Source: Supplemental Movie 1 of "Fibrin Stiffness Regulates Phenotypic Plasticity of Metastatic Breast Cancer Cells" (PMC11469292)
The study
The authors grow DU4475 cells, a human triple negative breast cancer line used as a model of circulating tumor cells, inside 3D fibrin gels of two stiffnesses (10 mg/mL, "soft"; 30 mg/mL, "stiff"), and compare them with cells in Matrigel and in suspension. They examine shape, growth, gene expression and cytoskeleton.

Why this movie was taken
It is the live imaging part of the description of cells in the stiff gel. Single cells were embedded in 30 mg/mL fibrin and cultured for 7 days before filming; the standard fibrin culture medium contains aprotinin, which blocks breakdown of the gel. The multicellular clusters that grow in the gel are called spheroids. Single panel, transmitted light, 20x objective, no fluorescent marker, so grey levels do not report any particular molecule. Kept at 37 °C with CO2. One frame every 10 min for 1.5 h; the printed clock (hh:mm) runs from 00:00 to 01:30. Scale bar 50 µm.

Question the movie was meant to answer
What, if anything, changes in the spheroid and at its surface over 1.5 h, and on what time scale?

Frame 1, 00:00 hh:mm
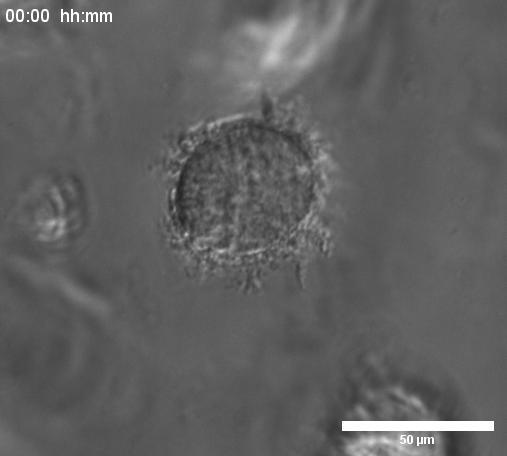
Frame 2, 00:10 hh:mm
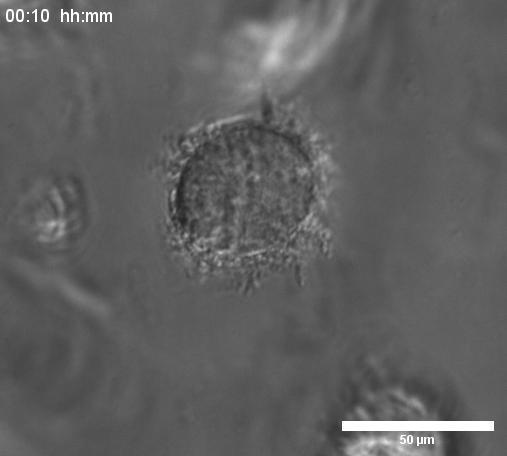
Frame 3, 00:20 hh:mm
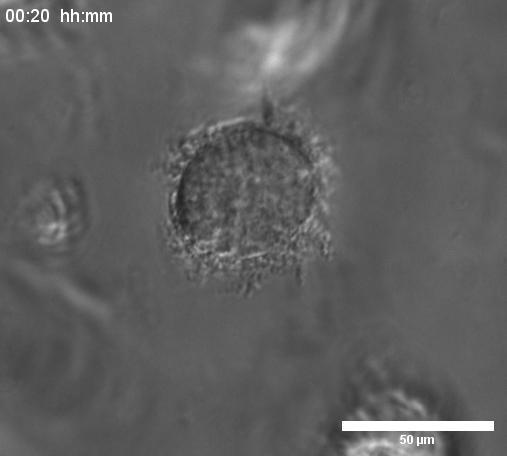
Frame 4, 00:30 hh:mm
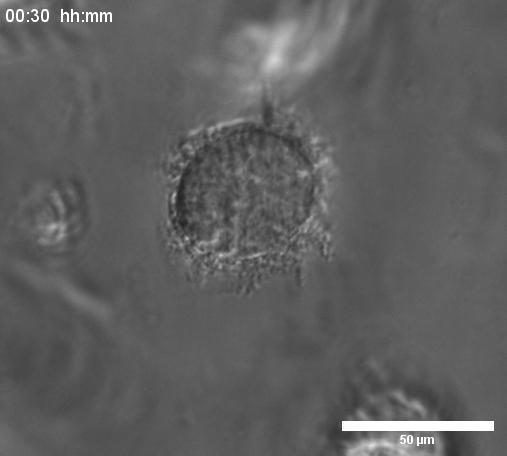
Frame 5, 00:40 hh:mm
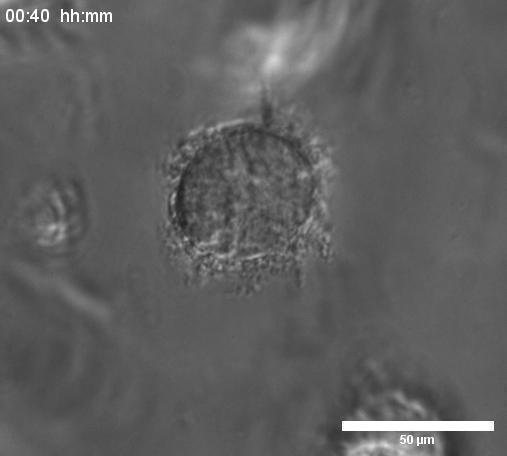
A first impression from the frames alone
A rounded contour about 7 µm wide becomes a nearly closed loop. Seen: a pale curve present from the start sharpens, joins a rounded outline by 01:10 and is a nearly closed loop with a smooth interior at 01:30, while the grain around it keeps changing. Inference: it could be a vacuole, a bleb pressed between cells, an engulfed cell (cell-in-cell), a small or dying cell, or an early fluid-filled space. The background mentions none of these. The change could be real formation or a slow shift of its equator into focus.

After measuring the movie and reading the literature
Rounded outline already present; one side sharpens
In one tumour-cell cluster, a rounded outline about 7 by 8 micrometres was already there when filming began; its left side grew sharper within the first hour, but it did not clearly close and did not become a smooth empty space.

In stiff fibrin these breast cancer cells grow as a tight ball with a fringe of blebs. The first reader saw, inside the lower left edge, a curve that became a nearly closed loop with a smooth interior, and listed a vacuole, a bleb, an engulfed or dying cell, or an early lumen. There is one such loop, in one spheroid, in one movie. No focus series, marker or second movie exists, so what it is and why it changes cannot be tested.

The outline is real but did not form during filming. After removing about 2.3 µm of drift (residual ≤0.2 px) it stands out in 10 of 10 frames, the first included. In a fair re-test, 0 of 615 other interior positions matched it in any of four frames.

Three parts of the description fail. The top never rises above ordinary grain, and the near-closed look rests on the last frame. The inside is not smooth: its texture and flicker are typical of the cell mass, while a smooth disc pasted in as a control was detected in 9 of 9 tests. The width does not grow. Height drifts up 0.9 µm, but from the weak top wall.

One part holds. The left wall narrows and brightens in the first hour, unevenly: up by 00:30, down by 00:50, up again at 01:00. This is not exceptional. Of 522 overlapping patches, 11 changed as much, all at one other place in the spheroid, and this site was picked because it changed.

The plainest reading is an ordinary cell outline or lobe between neighbours (about 80%), whose left border moved or turned (45%) or was only refocused (35%). Sharpness by sector shows no consistent tilt, but the lower fringe gains 21% and a second spheroid also sharpens, though that crop is affected by drift. A blur model decides nothing. Entosis lacks its visible signs; a thin vacuole or a dying cell is unlikely but not excluded.

The paper uses the movie for surface protrusions only. I opened Figures 1, 2, 4-7, the graphical abstract and the pages of Figures S4-S6; Figure 3 is gene expression. None follows this loop, but rounded outlines are visible in Figure 7B (after aprotinin withdrawal, a different condition) and in the section in Figure 5D. Nothing of biological interest is left as new beyond a contrast change in one cell-like outline. A confocal stack with a membrane dye would settle it.

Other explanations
1) Focus or tilt shift only (about 35%, included above). For: left wall narrows; bottom fringe sharpness ratio 1.21, interior 0.94-1.13; another spheroid at lower right also gains 6.66 to 7.57, though that crop is not registered and drift may cause it. Against: rim ratios 0.90-1.06 with no consistent gradient, fringe elsewhere 0.99-1.10; bright landmarks constant; blurring the last frame barely improves the match to frame 1 (0.80 to 0.82), and gaussian blur is a poor stand-in for brightfield defocus. Not excluded.
2) Cell-in-cell/entosis, about 5%. For: rounded body in a breast cancer cell mass. Against: no entry seen, no crescent nucleus or wide vacuole visible; markers absent, so untested.
3) Vacuole, lumen or fluid space, about 5%. Against: texture and activity ordinary, synthetic smooth disc detected 9 of 9. A thin one under overlying grain could be missed.
4) Dying cell, about 3%. No shrinkage or fragmentation seen; untested.
5) Overlying fringe or other, about 7%. The contour lies inside the bright rim line, but depth is unknown.

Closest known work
PMC11469292 (source, opened): same movie; reports bleb-like protrusions 1.5-4.0 µm wide at the surface; this contour is larger and inside the body. Its Figures 7B and 5D show rounded cell-like outlines in static views; what is left here is only one such outline changing contrast over 1.5 h. PMC5505699 (opened, passages): mitosis-driven entosis by time-lapse; same idea of one cell inside another, differs in that entry is followed, none is seen here. PMC7563411 (opened, passages): entosis review; needs crescent host nucleus and wide vacuole, not visible here. PMC10418304 (not opened, abstract only): entotic figures in breast cancer. Searches on lumens/vacuoles/gaps, intercellular blebs and DU4475 in fibrin gave nothing closer; keyword searches are not exhaustive.

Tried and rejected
Angular closure score: fraction of angles >30 above core 0.61-0.86, no steady trend. Smooth interior: rejected, with synthetic positive control. Blur model of defocus: inconclusive. Tilt map by sector: no consistent gradient, one fringe sector up 21%, which real protrusion growth could also give. Lower-right focus control: first crop held the scale bar, second is confounded by drift. Left neighbour is out of focus, so a weak control. First ring test let the loop choose its centre; repeated fairly in a check with the same outcome. Height growth: kept as weak only.

